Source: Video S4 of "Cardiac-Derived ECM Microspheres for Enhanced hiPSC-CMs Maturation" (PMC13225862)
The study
The authors make porous microspheres, about 0.2 mm across, from decellularized pig heart extracellular matrix (dcECM), formed by electrospray and crosslinked with glutaraldehyde. They culture several cell types on them, including cardiomyocytes derived from human induced pluripotent stem cells (hiPSC-CMs), and follow these for up to 8 months.

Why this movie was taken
It is the first, day 30, of a brightfield series filmed about every 30 days up to day 240 to follow any contractile activity of hiPSC-CMs on dcECM microspheres. No drug or electrical pacing is described. The cell line carries the calcium sensor GCaMP, but this is a single-panel transmitted-light view with no fluorescent marker, so brightness does not report calcium. The methods give a temperature-controlled stage and 100 frames per second; the playback speed of this file is not stated and no clock is printed. Many frames are repeats (about 477 distinct of 1430). Scale bar 200 µm.

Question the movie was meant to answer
At day 30, do the cells on the microspheres move, and if so where, how strongly, how regularly, and how do different regions compare in timing?

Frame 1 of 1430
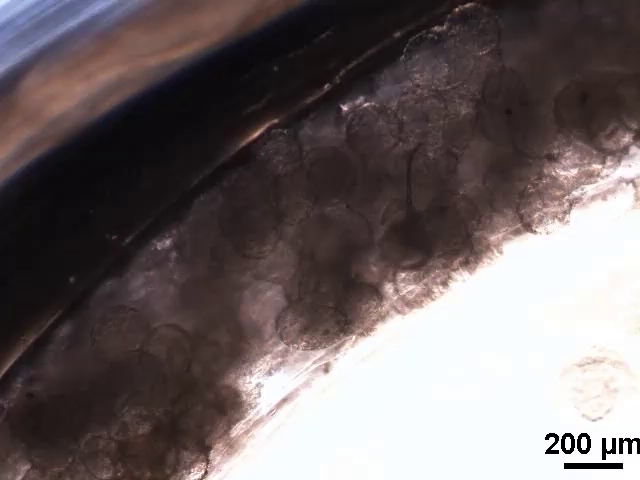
By day 30 the hiPSC-cardiomyocytes and their dcECM microspheres appear to have been built into one continuous aggregate. Dozens of rounded bodies of about 0.2 mm, the size of the microspheres, are packed several deep in a band along what is probably the well wall. Dense material fills the gaps between them, a thin dark strand seems to bridge two regions, and fine fibrous material lines the free edge facing the medium. I take the filling to be cells plus matrix they have deposited, but transmitted light through tissue this thick resolves neither single myocytes nor sarcomeres. One sphere lies apart in the medium, a useful reference for drift or stage movement.

hiPSC-cardiomyocytes are typically immature and can fire without pacing. Each action potential admits calcium, which triggers further release from the sarcoplasmic reticulum and activates the myofilaments; gap junctions carry excitation to neighbouring cells. Here the shortening cells would have to tug on crosslinked spheres, which act as passive, elastic loads and visible markers of force. Spheres moving together would suggest electrical coupling, although mechanical dragging could mimic it; independent rhythms would suggest separate pacemaking clusters.

This single frame cannot show whether the tissue is relaxed or contracting, so it serves as the positional baseline.

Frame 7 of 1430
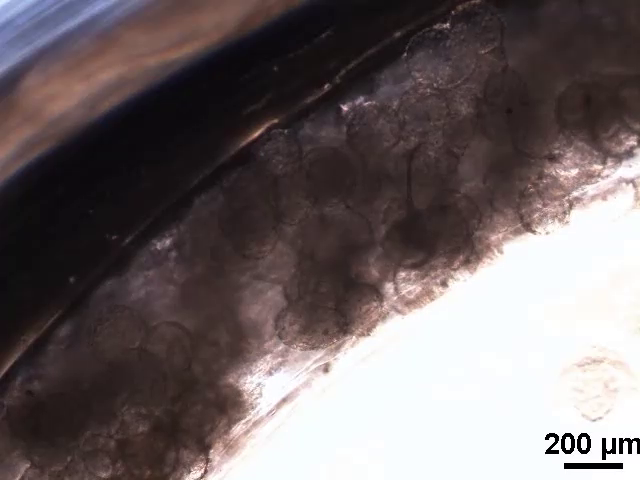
The cardiomyocyte tissue is already active at day 30, and this interval most likely catches it relaxing: spheres pulled out of place at the first frame spring back toward rest. The dark inclusion in the sphere at the far end of the band travels about 12 µm away from the wall toward the free edge, covering most of that distance in the first three movie frames and then slowing. Spheres beside the wall shift by about 11 µm, the dark cluster at the foot of the strand by about 7 µm, and spheres at the opposite end of the band by a similar amount. The well wall and the detached sphere stay put, which argues against stage drift, and the dark spot in one sphere moves only about 3 µm.

A fast start followed by a slowing approach fits myofilaments letting go while stretched spheres and matrix recoil; active shortening would more often begin abruptly and then hold. The baseline frame was therefore probably part-contracted rather than at rest. Cells in widely separated places relax within the same short interval, which suits gap-junction coupling, but mechanical pulling through the shared matrix could explain it too. Without a full cycle, neither the rhythm nor the direction of contraction is certain yet.

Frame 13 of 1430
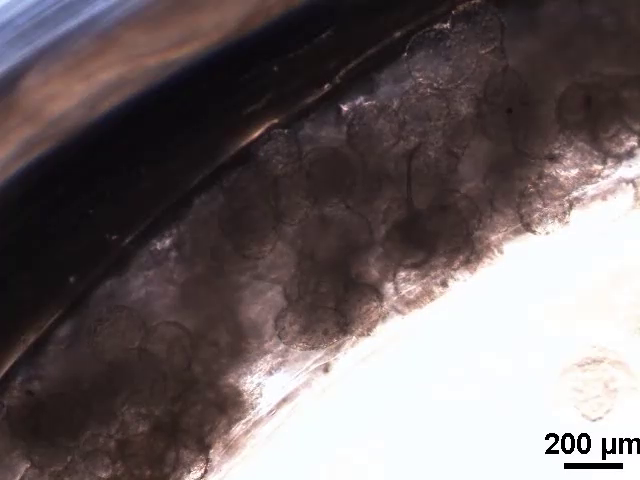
The cardiomyocyte tissue is at rest between these frames. The strand, the dark cluster at its foot and the detached sphere hold still to within a micrometre. The only residual motion is at the far end of the band, where the sphere's inclusion creeps about another 1 µm toward the free edge and the tissue along that sphere's lower rim is still settling.

This is the slow tail of the earlier movement, and it supports reading that movement as relaxation: force has fallen, and the stretched matrix and spheres complete the last part of the recoil slowly, as a viscoelastic load would. Late calcium removal in the far-end myocytes could add to it. The strand's foot has already stopped, so relaxation, or the mechanical recoil that follows it, ends later at the far end than there.

The stillness samples a pause between contractions and says little yet about rhythm.

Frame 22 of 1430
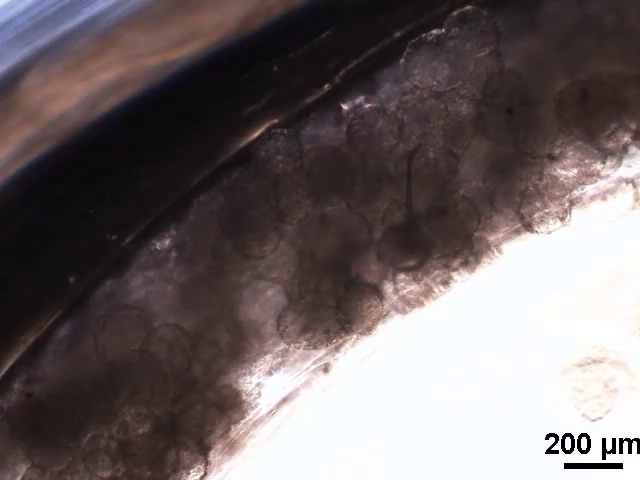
After the pause the cardiomyocytes contract, abruptly and in many places. Nothing moves until frame 19; by frame 22 the dark cluster at the foot of the strand has moved about 21 µm and the spheres beside the wall about 23 µm, both along the band away from its far end. The far-end sphere's inclusion has gone about 12 µm back toward the wall, reversing the earlier shift, and spheres at the opposite end move about 7 µm. The sudden pull contrasts with the earlier decelerating return, so this stroke is probably the shortening and the earlier one the recoil.

The directions differ by region. A free-edge sphere on the other side of the strand's foot moves about 5 µm toward that foot, so the tissue between them shortens instead of the whole aggregate sliding. The detached sphere is still, and the dark spot moves only about 2 µm, perhaps because opposing pulls balance there or it is anchored.

That many regions start within one sampled step suggests shared electrical excitation, though dragging through matrix remains possible. One contraction after one relaxation is a beat, but not yet a rhythm.

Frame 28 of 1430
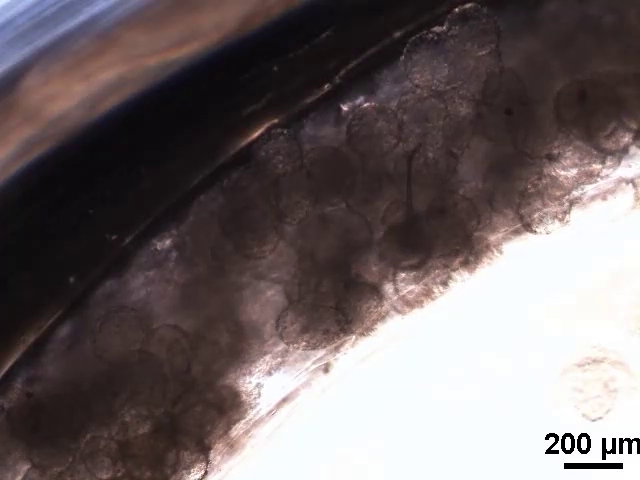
The same contraction peaks and begins to relax here, but not everywhere at once. The far-end sphere's inclusion finishes its wallward pull by frame 25, about 18-19 µm from rest, and is still fully held at frame 28. Over the same frames the dark cluster at the foot of the strand has already gone back almost half of its roughly 21 µm excursion, and the spheres beside the wall have started back as well. Spheres at the opposite end are still near their peak. The change of the strand's-foot cluster from angular to rounder is part of this recoil, with some tilt or change of depth.

This is thus one beat unwinding in sequence, with no second contraction. Myocytes near the strand's foot may have been excited earlier or have shorter action potentials and faster calcium removal, or the far end may be a softer, more viscous load that follows late; transmitted light cannot separate these. The dark spot shifts by about 3 µm at most, and the detached sphere not at all.

The hold of the far sphere for about two sampled steps shows that force is sustained, not a single brief twitch. No rhythm is established yet.

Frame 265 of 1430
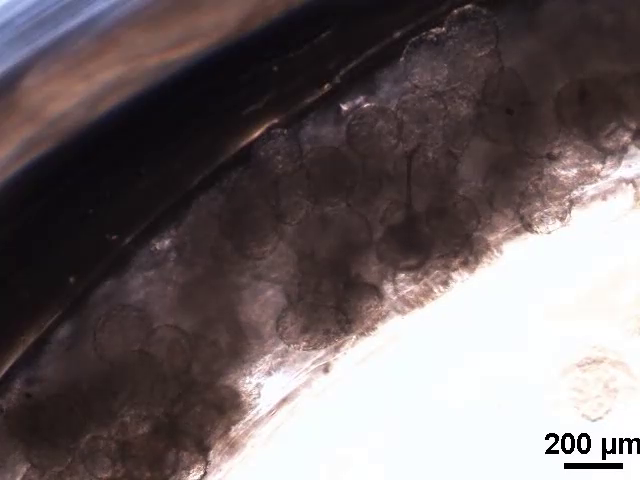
The cardiomyocytes go on beating, but slowly and with long pauses. After the contraction seen at frame 28 relaxes, five more begin, near frames 50, 103, 155, 204 and 259. The first follows the previous one by about 30 movie frames; the other four are 49-54 frames apart. Each contraction is much like the last, with the far-end sphere's inclusion pulled about 18-21 µm toward the wall within a few movie frames and then released, so the pauses come without loss of force. Frame 265 lies soon after the fifth pull, with the inclusion near the place it held at frame 28.

In the pauses none of the regions I can follow beats on its own: the strand's foot, the spheres by the wall, both ends of the band and the dark spot are quiet together. Only the far-end sphere creeps 2-4 µm further toward the free edge, as expected if stretched matrix keeps recovering. The long dwell is therefore the relaxed state and the brief wallward excursion the contraction.

A shared pause suggests that the whole aggregate follows one source that slows or skips, although a pacemaker that fires while its impulse fails to leave would look the same without a calcium or voltage signal.

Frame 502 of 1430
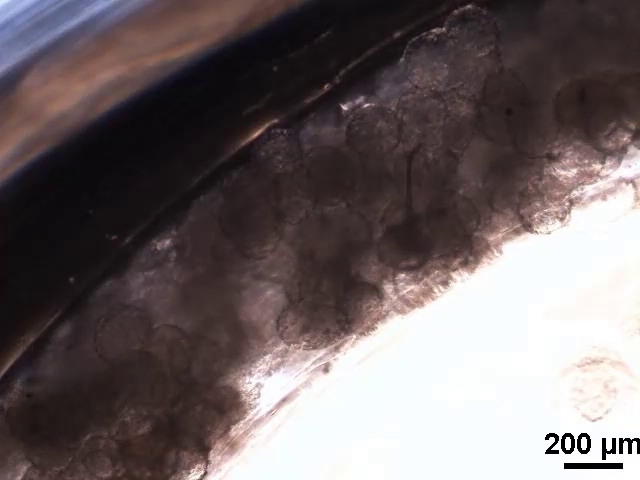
The cardiomyocytes now beat about twice as often, with no loss of strength. Nine contractions start between frame 265 and frame 502, spaced 24-28 movie frames apart, where the preceding intervals were about 52. The change is sudden: the first short interval follows directly on a long one. A halving of the interval without a change in each beat's length points to skipped beats earlier, from failed conduction or a pacemaker that did not fire, more than to gradual warming or slower playback.

A whole beat can be followed. The far-end sphere's inclusion leaves its wallward position, returns about 18 µm toward the free edge within a few movie frames, rests, and is pulled back abruptly. The quick return fits calcium removal and myofilament relaxation, with stretched matrix and spheres probably supplying recoil.

The regions share the beat but not in strict lockstep. In the sampled pictures that catch the change, the strand's foot is further into its pull than the far sphere, and further into its release. Conduction delay, slower relaxation at the far end or slow mechanical transmission could each do this; separate pacemakers are not supported, because every beat appears in both. The dark spot and free-edge sphere move only a few micrometres.

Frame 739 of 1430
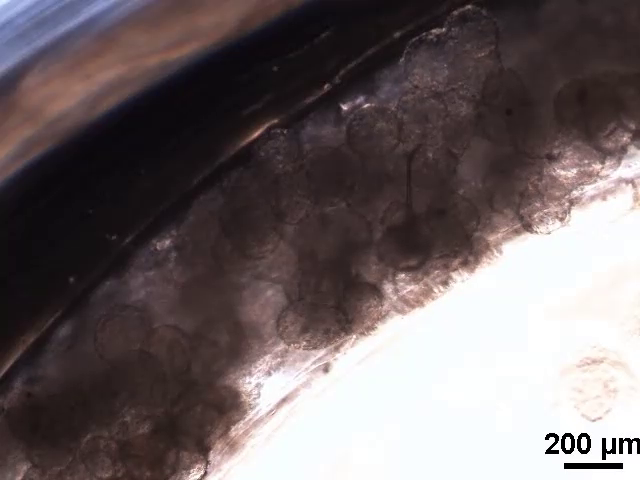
The cardiomyocytes hold a steady beat, with no visible fatigue, loosening or compaction since frame 502. Nine contractions start in this interval, 24-28 movie frames apart, and each one can be seen in the strand's foot, the spheres by the wall and both ends of the band. The far-end sphere's inclusion again returns about 18 µm toward the free edge within a few movie frames, rests, and is pulled abruptly back to almost its earlier wallward place. This is regular pacemaking, within the limits of sampling one picture in about three movie frames.

The rate in seconds stays open: a cycle of roughly nine distinct pictures would last only 0.09 s at 100 frames per second, implausibly short for hiPSC-cardiomyocytes, so recorded frames were probably omitted.

The strand's foot continues to lead: it completes its pull slightly before the far sphere and is largely relaxed while the far sphere is still held. The same order beat after beat suggests a fixed activation path or fixed differences in contraction length and load, with no loss of coordination. The dark spot moves about 4 µm and late, so it is probably carried by its neighbours or held by opposing pulls.

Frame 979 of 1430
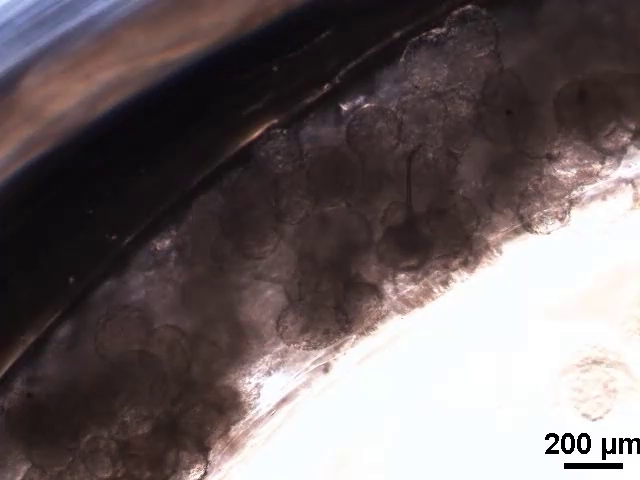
The cardiomyocytes are still beating with essentially the same reach and the same relaxed arrangement. There is no sign of fatigue or compaction, and the crosslinked spheres keep returning to place. Nine beats about 27 movie frames apart separate this frame from frame 739 and end with the far sphere's inclusion almost exactly where it was, supporting steady pacemaking.

The beat is asymmetric. The inclusion is drawn most of the way wallward within about one sampled step, but its return is spread over at least two, with a slow tail before the rest. Slower relaxation is expected when calcium clearance and cross-bridge detachment limit the fall in force, and immature hiPSC-cardiomyocytes often reuptake calcium slowly. Viscous matrix could also delay recoil, and the coarse sampling prevents measuring either phase precisely.

The asymmetry differs by place. Tissue at the strand's foot is pulled slightly earlier and finishes its return several movie frames before the far sphere, so the slow tail belongs mainly to the far end and is not a fixed property of the whole aggregate. The dark spot still moves only a few micrometres. Electrical coupling and mechanical pulling remain unseparated.

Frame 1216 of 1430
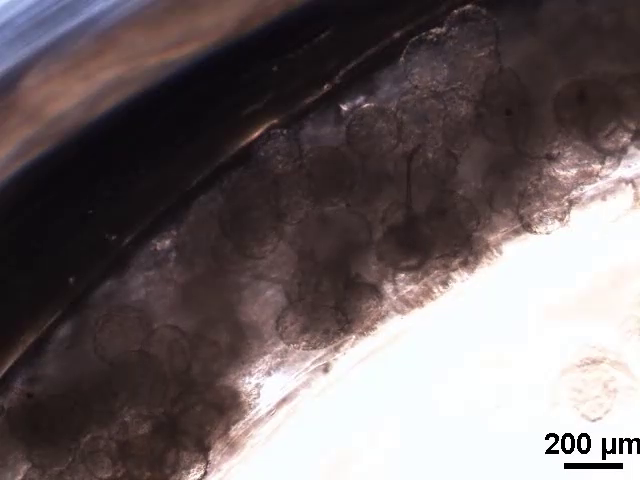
The cardiomyocytes beat with unchanged reach, and the tissue has neither compacted nor loosened, so the crosslinked spheres still restore the same arrangement after each contraction. Nine more beats, about 26 movie frames apart, have passed since frame 979. Resting positions have crept by only a micrometre or so, and the detached sphere shows a similar shift, so that is mostly slight stage drift.

The far sphere's inclusion starts a beat pulled toward the wall, eases back through an intermediate position, rests about 16-20 µm nearer the free edge, then jumps back almost completely within one or two sampled steps. It stays more than halfway to the wall for about a third of each cycle, roughly 9 of 26 movie frames, and spends most of the rest near its relaxed place. Such a hold could reflect prolonged action potentials and slow calcium clearance, or viscous delay in the matrix. Shorter excursions at the strand's foot, about 7 frames, favour a local difference in relaxation or load.

The dark spot and free-edge sphere remain nearly fixed, moving only a few micrometres per beat. Spheres at the opposite end move about 10 µm, slightly after the strand's foot, and return to the same rest.

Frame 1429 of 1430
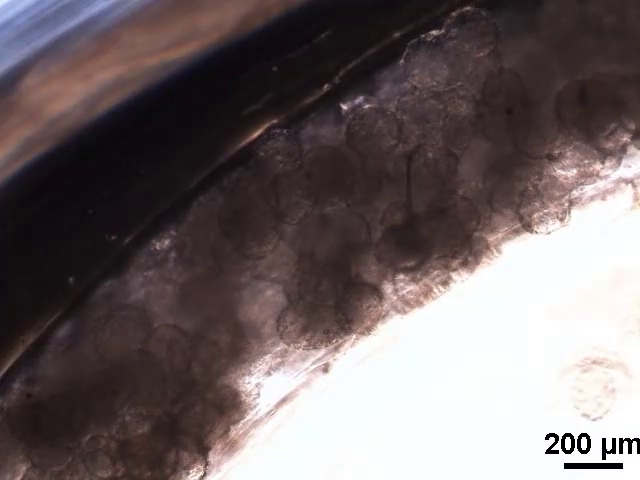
The cardiomyocytes end the movie still beating with full reach. Eight contractions start after frame 1216, about 27 movie frames apart, and the far sphere's inclusion repeats its course each time: held toward the wall, eased back over several sampled pictures, at rest, then pulled again.

This frame catches the last pull on its way. The strand's foot and the spheres beside the wall are already at full excursion, while the far sphere's inclusion is still about 6 µm from its frame 1216 position and the opposite-end spheres have not quite finished. The clearer sphere borders at the strand's foot belong to this earlier phase of the beat, so the frame shows directly that the foot region leads.

By day 30, then, widely separated regions contract at one shared period and in a repeatable order. Movement is largest at the lower rim of the far-end sphere, roughly 30 µm, nearly as large by the wall and at the strand's foot (22-25 µm), about 10 µm at the opposite end, and only a few micrometres at the dark spot and free-edge sphere. Shared excitation through gap junctions is likely, but passive dragging is not excluded, and the true rate stays unknown.

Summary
The hiPSC-cardiomyocytes contract repeatedly without described pacing and tug the dcECM spheres embedded in their aggregate, which then recoil. The movie opens on a contraction already relaxing, and 50 more begin before it ends. Directions differ by region: the far-end sphere's inclusion moves about 18-20 µm wallward, the strand's foot and the spheres beside the wall move 22-25 µm along the band away from that end, and a free-edge sphere beyond the foot moves about 5 µm to meet them. The tissue therefore shortens and does not slide as one body.

Beats start near frames 20 and 50, then 103, 155, 204 and 259, roughly double spacing. From there they recur every 24-29 frames, on average 26.6, to the end. Contractions do not weaken, and resting positions shift by only a micrometre or two, much of it slight stage drift, so there is no sign of fatigue or compaction.

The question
Largely answered. Yes, the cells move spheres at day 30, as frames 1, 22 and 265 show against the stationary detached sphere. Movement is largest at the lower rim of the far-end sphere (roughly 30 µm), the spheres by the wall and the strand's foot, about 10 µm at the opposite end, and 3-5 µm at the dark spot and the free-edge sphere. Displacement shows force only indirectly.

Rhythm is irregular early, with four long intervals between frames 50 and 259, then steady. The regions I followed share the beats, and all fall silent together in the long pauses. Timing is close but not identical: the strand's foot and wall spheres lead, and the far-end and opposite-end spheres follow by about one movie frame in contraction and one to three in relaxation, up to roughly a tenth of a cycle. Conduction delay and mechanical transmission remain unseparated, and the beat rate in seconds is unknown.

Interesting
1. The long early intervals (about 52 frames) are almost exactly twice the later ones, while single excursions do not widen, so slow playback is unlikely. Consecutive pictures in the pauses differ slightly and the far sphere keeps creeping 2-4 µm, so frozen inserted frames are unlikely too. This could be 2:1 conduction or exit block, or skipped pacemaker firing. I am confident of the pattern, not its cause. GCaMP or voltage imaging with original timestamps would show whether any pacemaking site fires during the pauses.

2. The order of regions repeats: in every sampled picture that catches the strand's foot partway, the far-end inclusion is behind it, both rising and falling. Excitation may reach the foot region first, or the far end may relax slowly or carry a more viscous load. Tissue beyond the opposite-end spheres moves almost with the foot, so a simple wave outward is not shown. Regional voltage or calcium imaging at full frame rate, before and after blocking myosin, would separate electrical from mechanical delay.

3. Beats after long pauses are no stronger at the strand's foot or by the wall. The far inclusion travels about 10% further, but only because it starts from a more relaxed position; its endpoint hardly changes. There is thus little sign of post-rest strengthening. At baseline hiPSC-cardiomyocytes use their sarcoplasmic reticulum store poorly [PMC9504605], which might explain it, or a stiff load could mask it. Paced pauses with force and calcium recording, with and without ryanodine, would test this.

4. A free-edge feature about 0.1 mm from the strongest motion moves by less than 2 µm per beat. Local anchorage, balanced pulls or absence of myocytes are guesses; troponin and collagen staining with laser release of attachments would distinguish them.

